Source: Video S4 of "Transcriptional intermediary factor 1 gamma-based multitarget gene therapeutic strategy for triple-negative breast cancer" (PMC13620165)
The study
The authors deliver a codon-optimized human TIF1γ gene (opti-hTIF1γ; TIF1γ is a transcriptional regulator and E3 ubiquitin ligase) to TNBC cells, patient tissue and mouse models, and test its effects on the cancer cells and on macrophages around them.

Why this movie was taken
It is the opti-hTIF1γ condition of a live coculture assay; a separate movie shows the mock (tdTomato-only) control. Human MDA-MB-231 TNBC cells were transfected 48 h earlier with opti-hTIF1γ linked to tdTomato (red, reports cells expressing the construct). They were mixed at 1:4 with macrophages derived from THP-1 human monocytes by PMA and stained with the dye DiO (green). Bright-field is overlaid with both fluorescence channels in a single panel. Frames were taken every 15 min for 36 h from the start of coculture. The yellow box marks the representative field used in a figure. The scale bar is 200 µm, with a mark at 100.

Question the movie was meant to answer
How do the red cancer cells behave over time in the presence of the green macrophages, and how do the two cell types interact?

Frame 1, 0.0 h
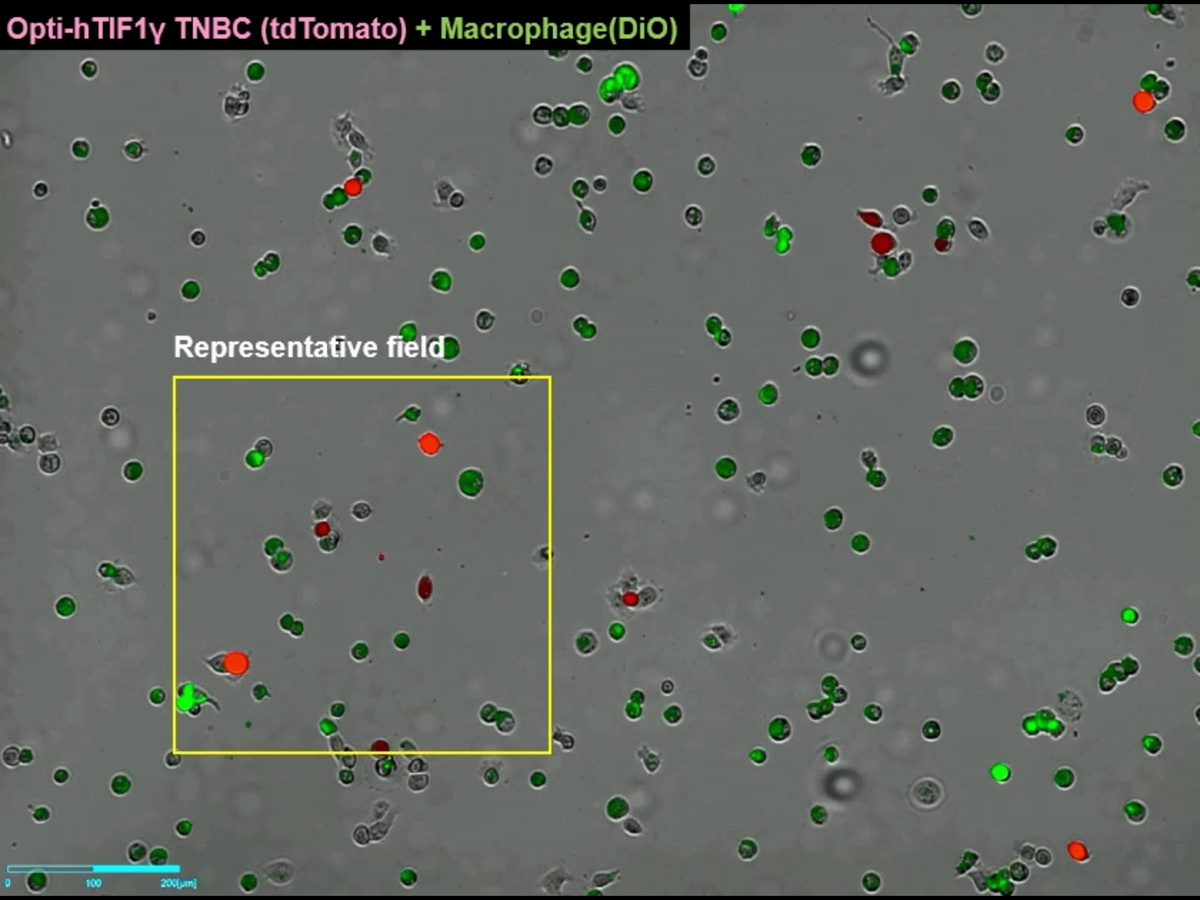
This coculture sets human breast cancer cells among macrophages, which can ignore, support or engulf them. MDA-MB-231 cells are normally spindle-shaped, motile and proliferative. In other work, TIF1γ restrains TGF-β signalling, partly through SMAD4, a pathway that helps keep such cells invasive. PMA drives THP-1 monocytes to stop dividing and become adherent, phagocytic macrophages, which sample neighbours by contact and take up cells that display "eat-me" signals or lose "don't-eat-me" signals. The experiment asks whether cancer cells expressing opti-hTIF1γ survive, move and divide, or are attacked and cleared.

At the start, the macrophages are mostly round, scattered singly or in small clusters, as expected of freshly seeded cells that have barely spread; a few already extend a tail. Only about a dozen cells carry tdTomato, with widely varying brightness, probably reflecting uneven construct uptake. Some are round, while a few are spindle-shaped and evidently attached. Several already touch DiO-positive or unlabelled cells, but contact at time zero may simply reflect how they settled and does not show recognition or engulfment. The unlabelled cells could be untransfected cancer cells or poorly stained macrophages. A small tdTomato-positive fragment suggests that some cancer-cell debris predates the recording.

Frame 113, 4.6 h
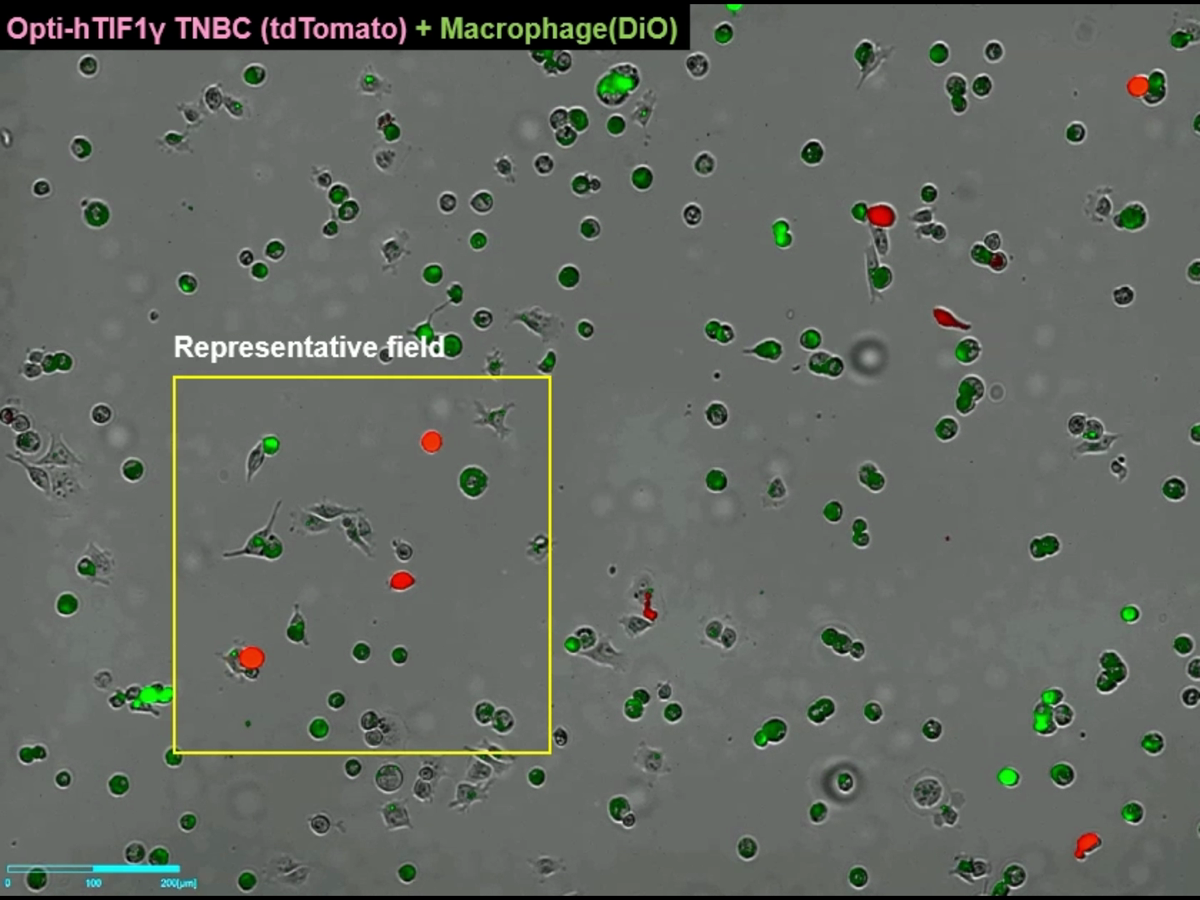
Contact is now followed by loss of some tdTomato cancer cells. In the representative field, the small dim cell ringed by unlabelled or faintly DiO-positive neighbours shrinks, then loses its signal between 2.3 and 3.1 h, after which those neighbours spread and separate. Another contacted cell, upper left, fades almost completely. Engulfment and digestion probably explain this, but lysis with leakage of tdTomato would look similar; no enclosing phagocytic cup is resolved. The cell just outside the field breaks into pieces against its neighbours, suggesting death or piecemeal uptake. A cell at the field's lower edge dims from about 1.4 h too, but a thin granular sheet spreads where it was by 3.6–4.6 h, so it may have flattened rather than died, or been taken up by a spreading macrophage.

Contact is not always fatal: the large bright cell stays intact beside its attached partner. Free cells also survive, one brightening, probably from continued expression, and a spindle-shaped one crawling roughly 150 µm. Opti-hTIF1γ therefore has not abolished motility. Many DiO-positive macrophages remain round, while the spreading cells with DiO puncta could be macrophages or cancer cells that acquired dye.

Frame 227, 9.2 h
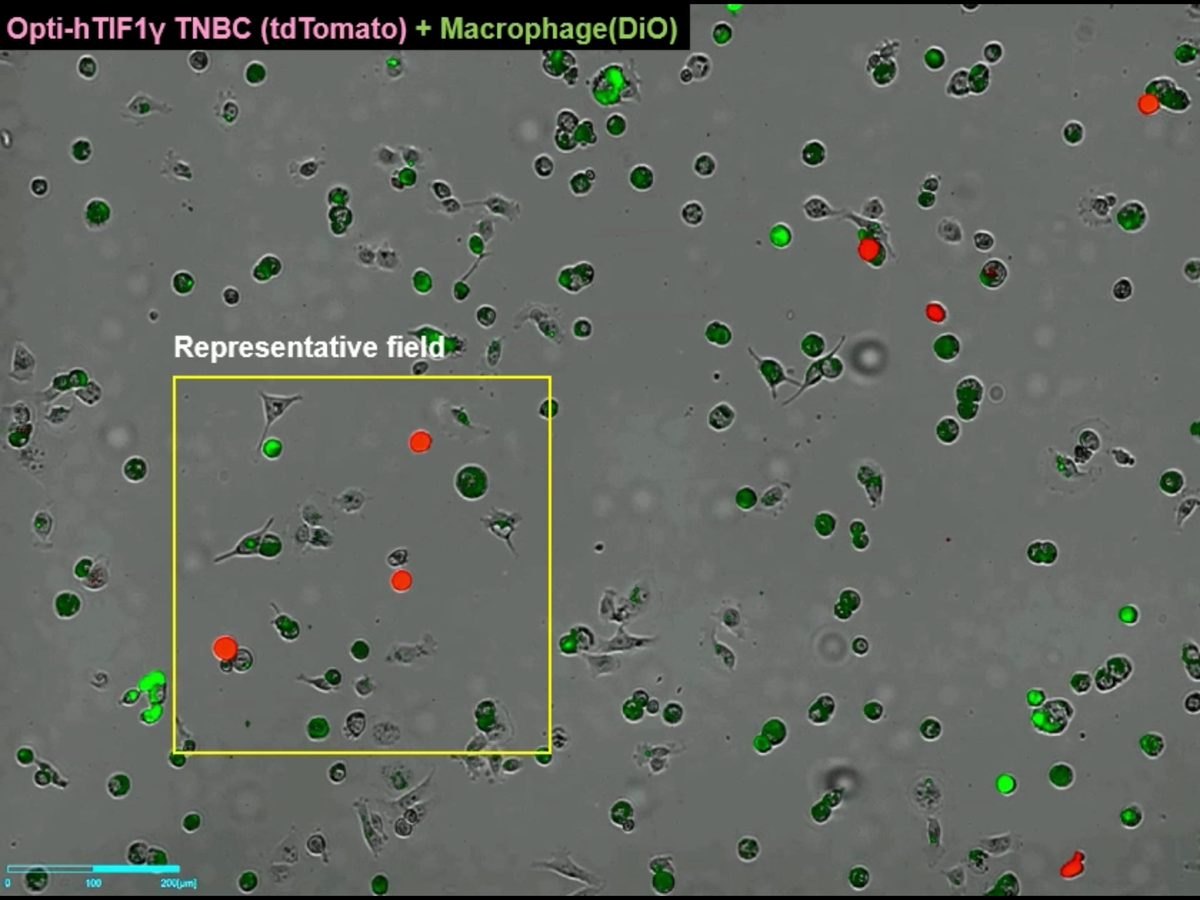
A DiO-positive cell probably engulfs a whole, dim tdTomato cell, while most of the bright cancer cells stop spreading but survive. In the upper right, the dim cell still has its own round outline against the DiO-positive cell at 7.0 h; by 7.3 h the two share one oval outline and by 7.5 h a single round one, with the tdTomato held as a compact patch inside it through 9.2 h. Loss of the target's own border within half an hour fits phagocytosis of a failing cell, though fusion or stacking in depth is not excluded. The fragmented cell just outside the representative field loses its last clear signal by about 6.9 h among its spread neighbours.

The spindle-shaped crawler retracts by 6.1 h and stays compact without dividing, so mitotic rounding is unlikely; weakened adhesion or stress is more probable. The central cell in the field also rounds, whereas the one at lower right stays irregular and mobile. Seven bright cells persist, and none visibly divides.

The large cell at the field's lower left is shifted about as its partner moves and then rounds, yet stays whole. Prolonged contact alone therefore does not trigger uptake. Without the control, none of this can be attributed to TIF1γ.

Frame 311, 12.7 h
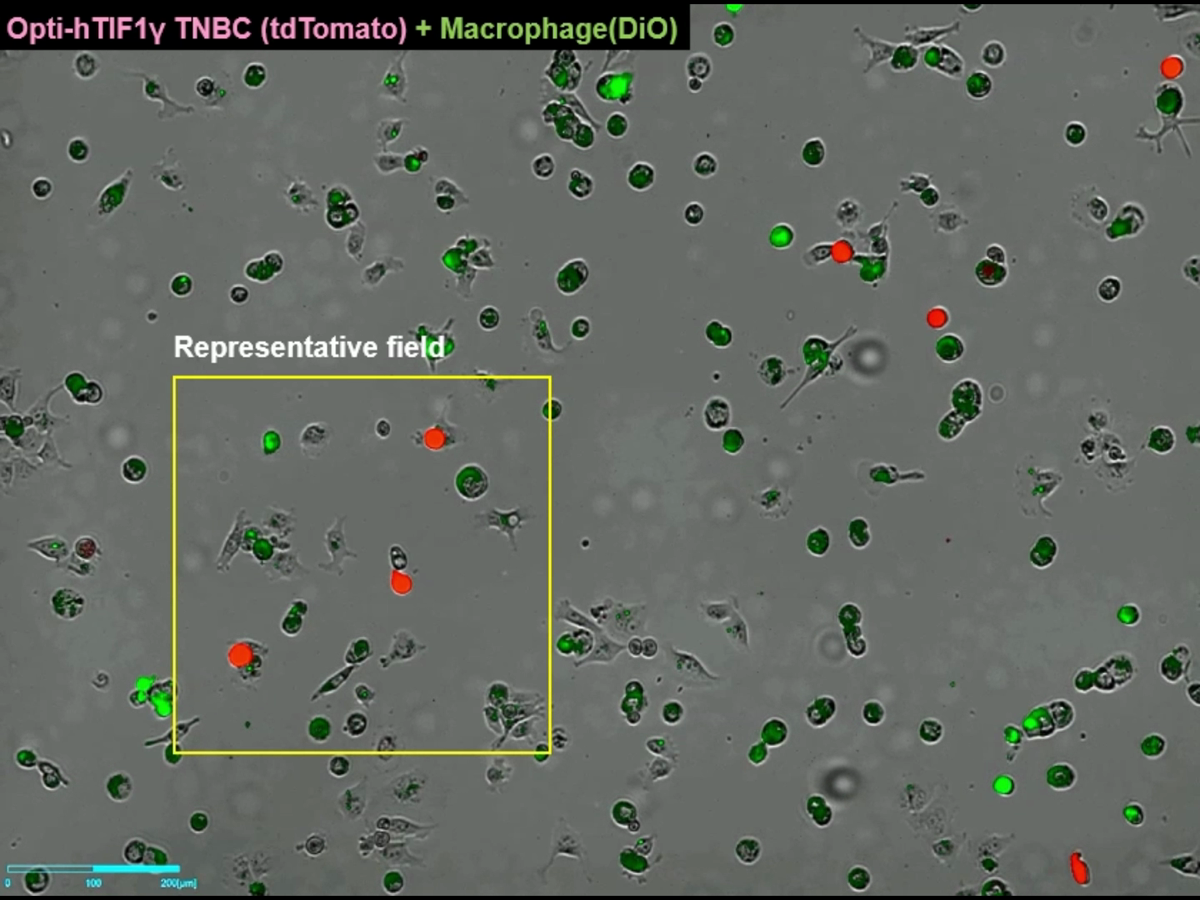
The cancer cells and their neighbours have settled into contact without killing: all seven bright tdTomato cells keep their signal, and none divides. Spread cells nevertheless keep handling them. The large round cell at the field's lower left is carried inward until about 12.1 h, then partly back, as its attached, DiO-speckled neighbours extend and retract. It stays round, so it is probably towed through adhesions rather than crawling. The upper cell in the field, previously free, has a spread cell against it by 12.7 h.

The central cell draws out a short taper toward its attached partner from about 12.1 h. This could be its own protrusion, pulling by the partner, or early nibbling (trogocytosis), but no tdTomato visibly transfers.

The dim speckled tdTomato persists within the upper-right DiO-positive cell and in a round cell left of the field. If this is engulfed material, digestion is slow; DsRed-family proteins often resist lysosomal breakdown. Weakly expressing or dying cancer cells remain possible.

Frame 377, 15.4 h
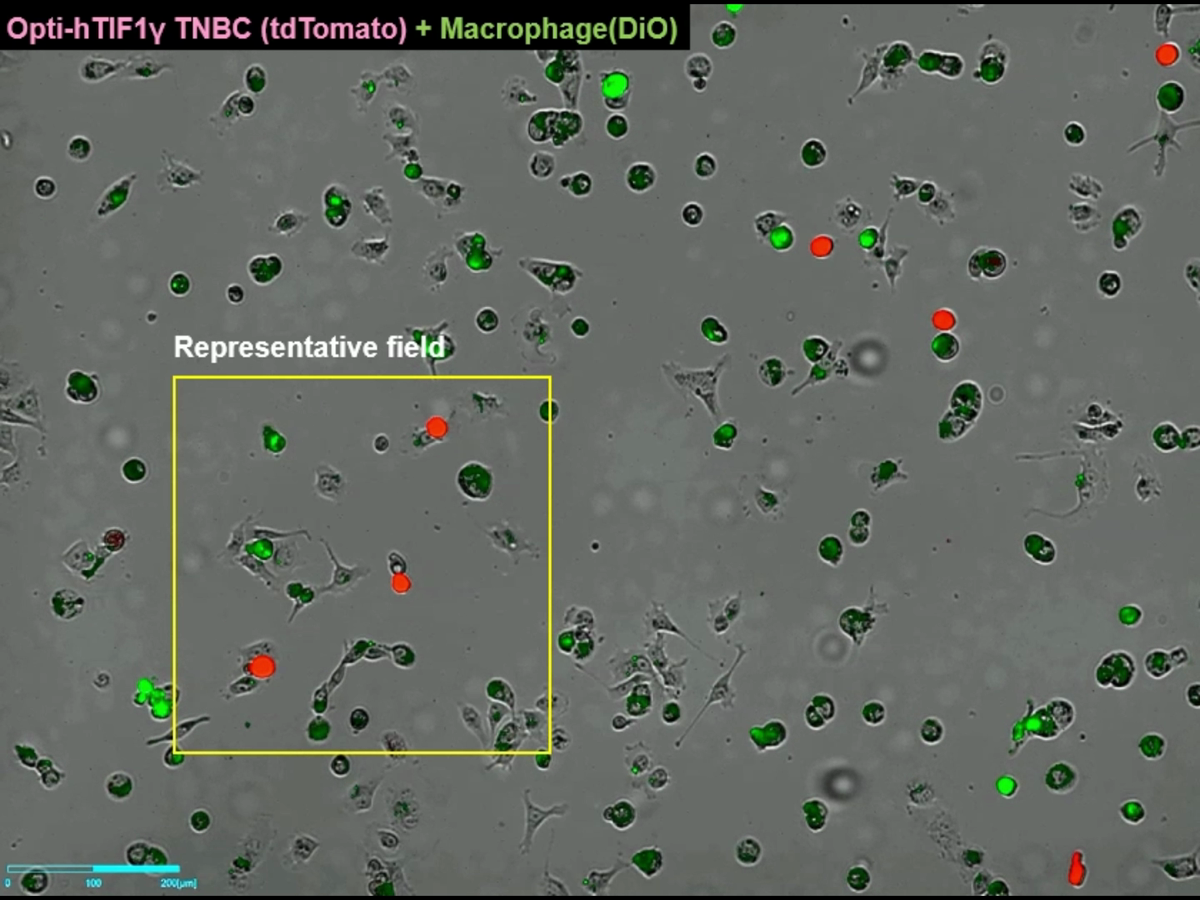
The coculture remains in a truce: all seven bright tdTomato cells survive, still without dividing, but their contacts are being remade. The cell caught in the upper-right cluster comes free of its spread neighbours by about 14.9 h and stays bright, so it escaped or was released unharmed. Another, to its lower right, now sits directly against a DiO-positive cell. Such turnover fits macrophage sampling without commitment to engulfment.

The central cell's taper shortens from 13.6 h, leaving a small knob toward its partner. This favours reversible stretching over progressive nibbling, although the body looks slightly smaller by 15.4 h. The large round cell in the lower left of the field is drawn another 25 µm or so inward as its neighbours respread, again suggesting towing. The lower-right cell repeatedly lengthens and shortens with little net travel, so its cytoskeleton is active.

DiO-positive and unlabelled cells also join one another through chains and long processes. The speckled cell left of the field moves alongside its spread neighbour, its dim tdTomato still not cleared.

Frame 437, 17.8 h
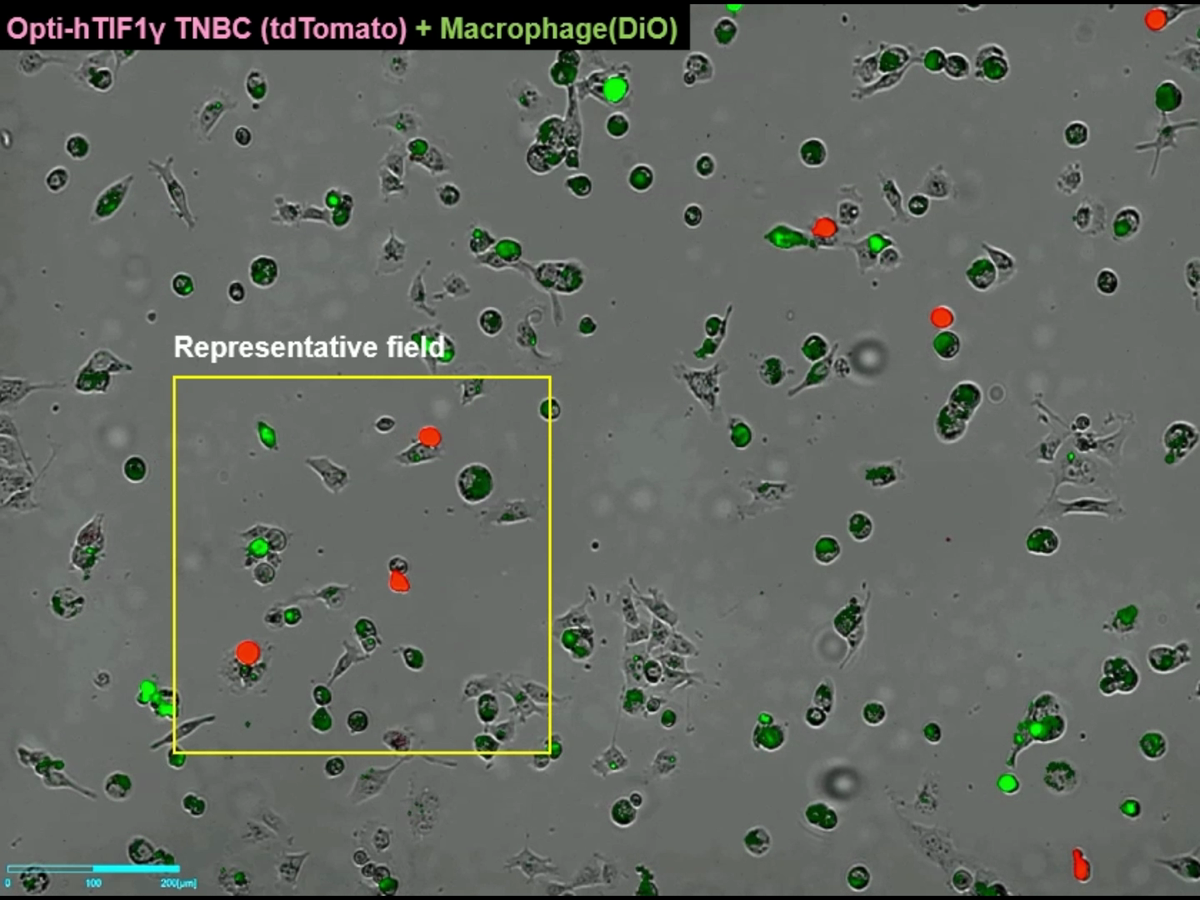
The truce holds: all seven bright tdTomato cancer cells survive, again without dividing, while their neighbours do most of the moving. In the upper right, a brightly DiO-positive cell changes from round to elongated and presses against a previously free cancer cell, a macrophage-like switch to adhesion and probing that transfers no visible tdTomato. The large round cell in the field is carried in and out as its spread partner reshapes beneath it, supporting towing over crawling. The central cell's taper re-forms by 17.0 h with no progressive loss, further weakening the nibbling idea.

The dim tdTomato changes more. Left of the field, the speckled cell loses its round shape by 17.8 h and draws out along its DiO-speckled neighbour, with faint tdTomato still in its own outline, so it probably spread rather than being absorbed. The tdTomato in the upper-right DiO-positive cell fades between 15.6 and 16.5 h, about nine hours after the two cells came to share one outline, consistent with slow digestion, though focus could hide it. Meanwhile, DiO-positive chains in the field break apart and mostly unlabelled spread cells gather to its right, so these associations are transient.

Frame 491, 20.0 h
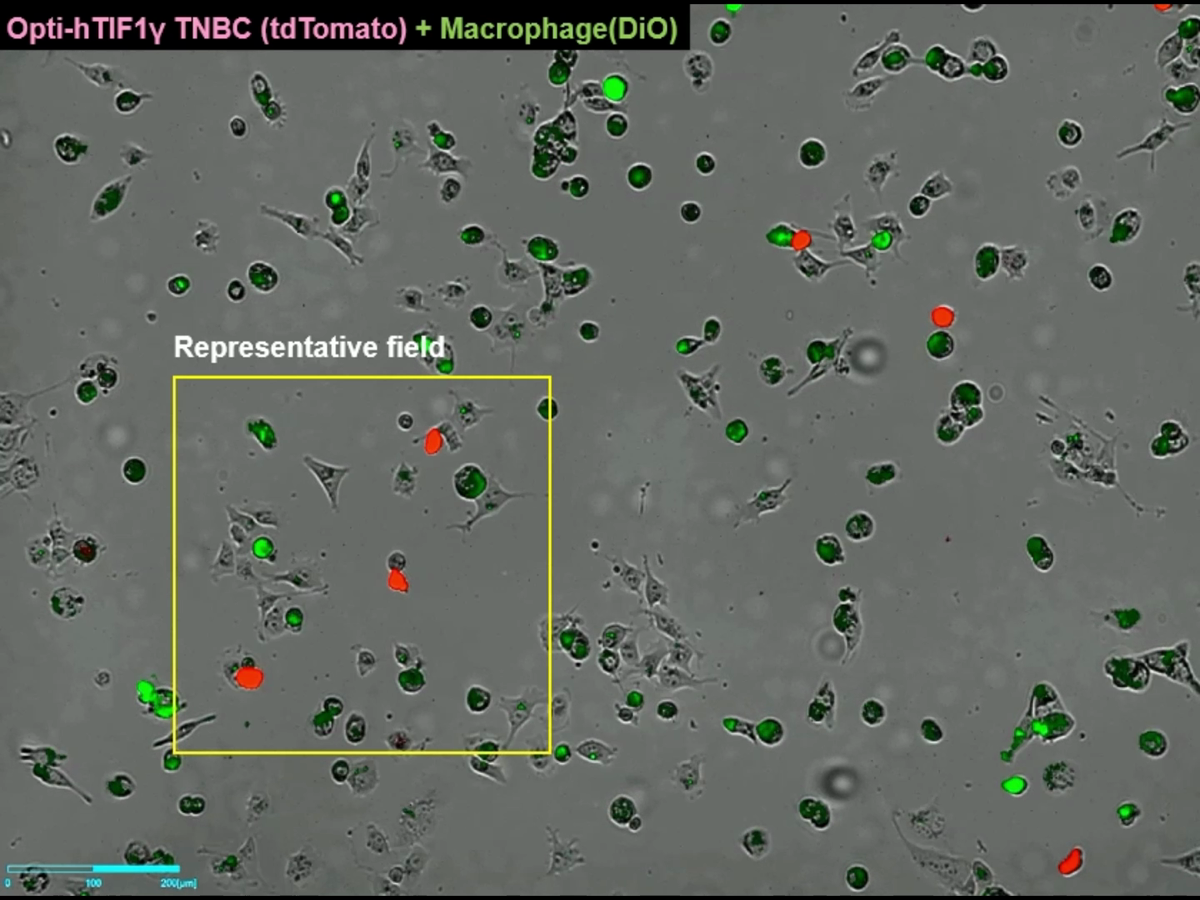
All seven bright tdTomato cells persist without visible division, although the one in the upper-right corner is now partly out of view. One neighbour, however, probably does divide. In the field, the DiO-speckled cell beneath the upper cancer cell rounds by 18.1 h, forms two bodies by 18.3 h, then respreads as two cells that end up on either side of it by about 19.3 h. As PMA normally stops THP-1 division, this partner may be an untransfected cancer cell carrying transferred dye, so its contact need not be macrophage sampling; a hidden second cell is not excluded.

The pulled cancer cell becomes elongated and angular but stays bright. The large cell at lower left moves about 30 µm and loses its round outline, through partner traction or its own renewed spreading. In the upper right, another is drawn against the DiO-positive cell as that cell shortens, without visible uptake.

Left of the field, the dim speckled cell rounds again by 20.0 h, its tdTomato stronger as it thickens. Reversible spreading suggests a living cell, either expressing weakly or holding undigested material.

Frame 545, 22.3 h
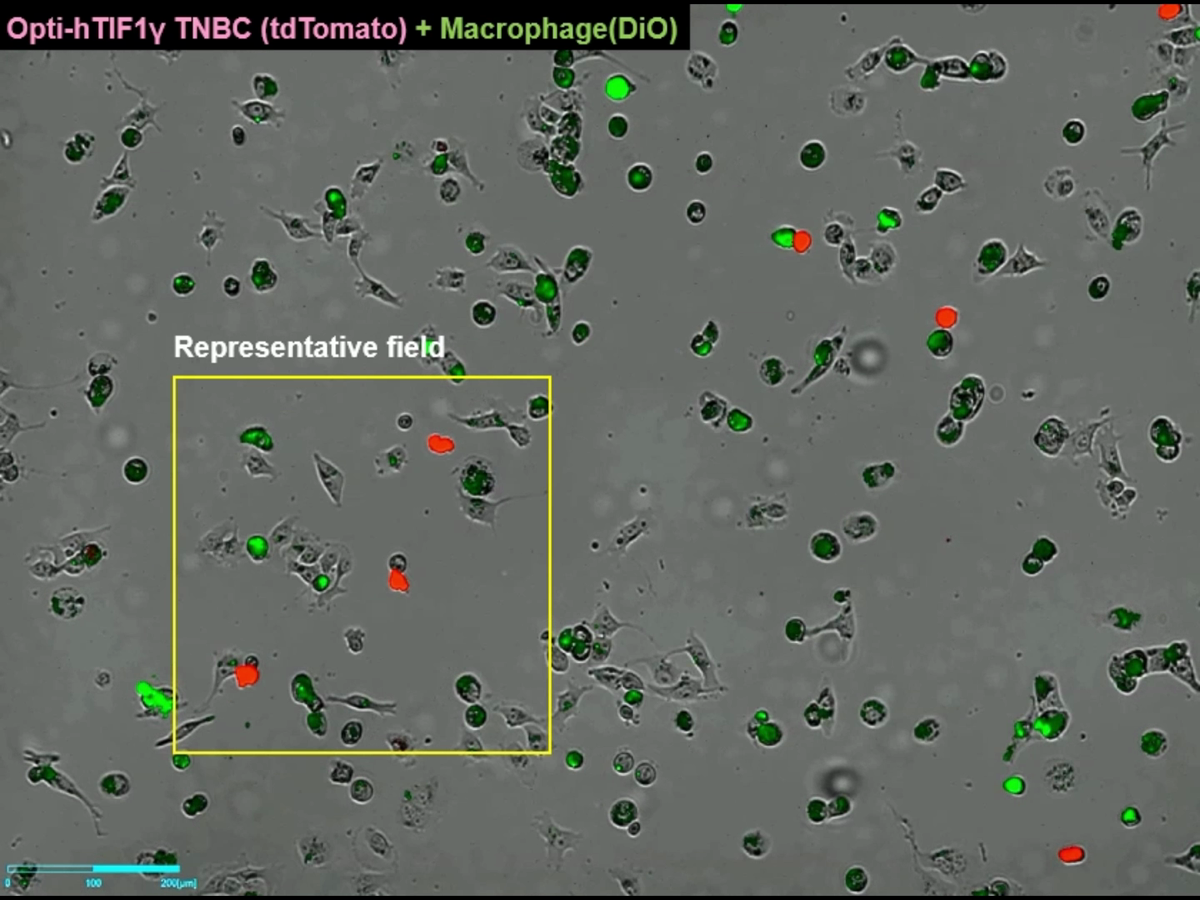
The bright tdTomato cells still survive without dividing, while contacts keep breaking and unlabelled cells probably continue to proliferate. In the representative field, the upper cancer cell stretches toward its spread partner at 20.4 h, is free by 20.8 h, and stays compact and bright as that partner and its neighbours move off. It was therefore towed and released, with no visible loss of tdTomato, which argues against this contact being a step toward engulfment. To the right of the field, the cell seated on a DiO-positive cell begins to put out small, short-lived knobs from about 20.8 h.

In the cluster at the field's left, a faintly DiO-speckled cell rounds by 20.8 h, is two bodies at 21.0 h and has respread as flat cells by 21.5 h. This resembles mitosis and probably marks an untransfected cancer cell with acquired dye, though two cells touching could look the same.

The large DiO-positive cell near the upper cancer cell turns from smooth to granular and dimmer after 21.9 h; vacuolation, early damage or a focus change could explain it. Faint tdTomato still persists left of the field and at its lower edge, so any digestion remains incomplete.

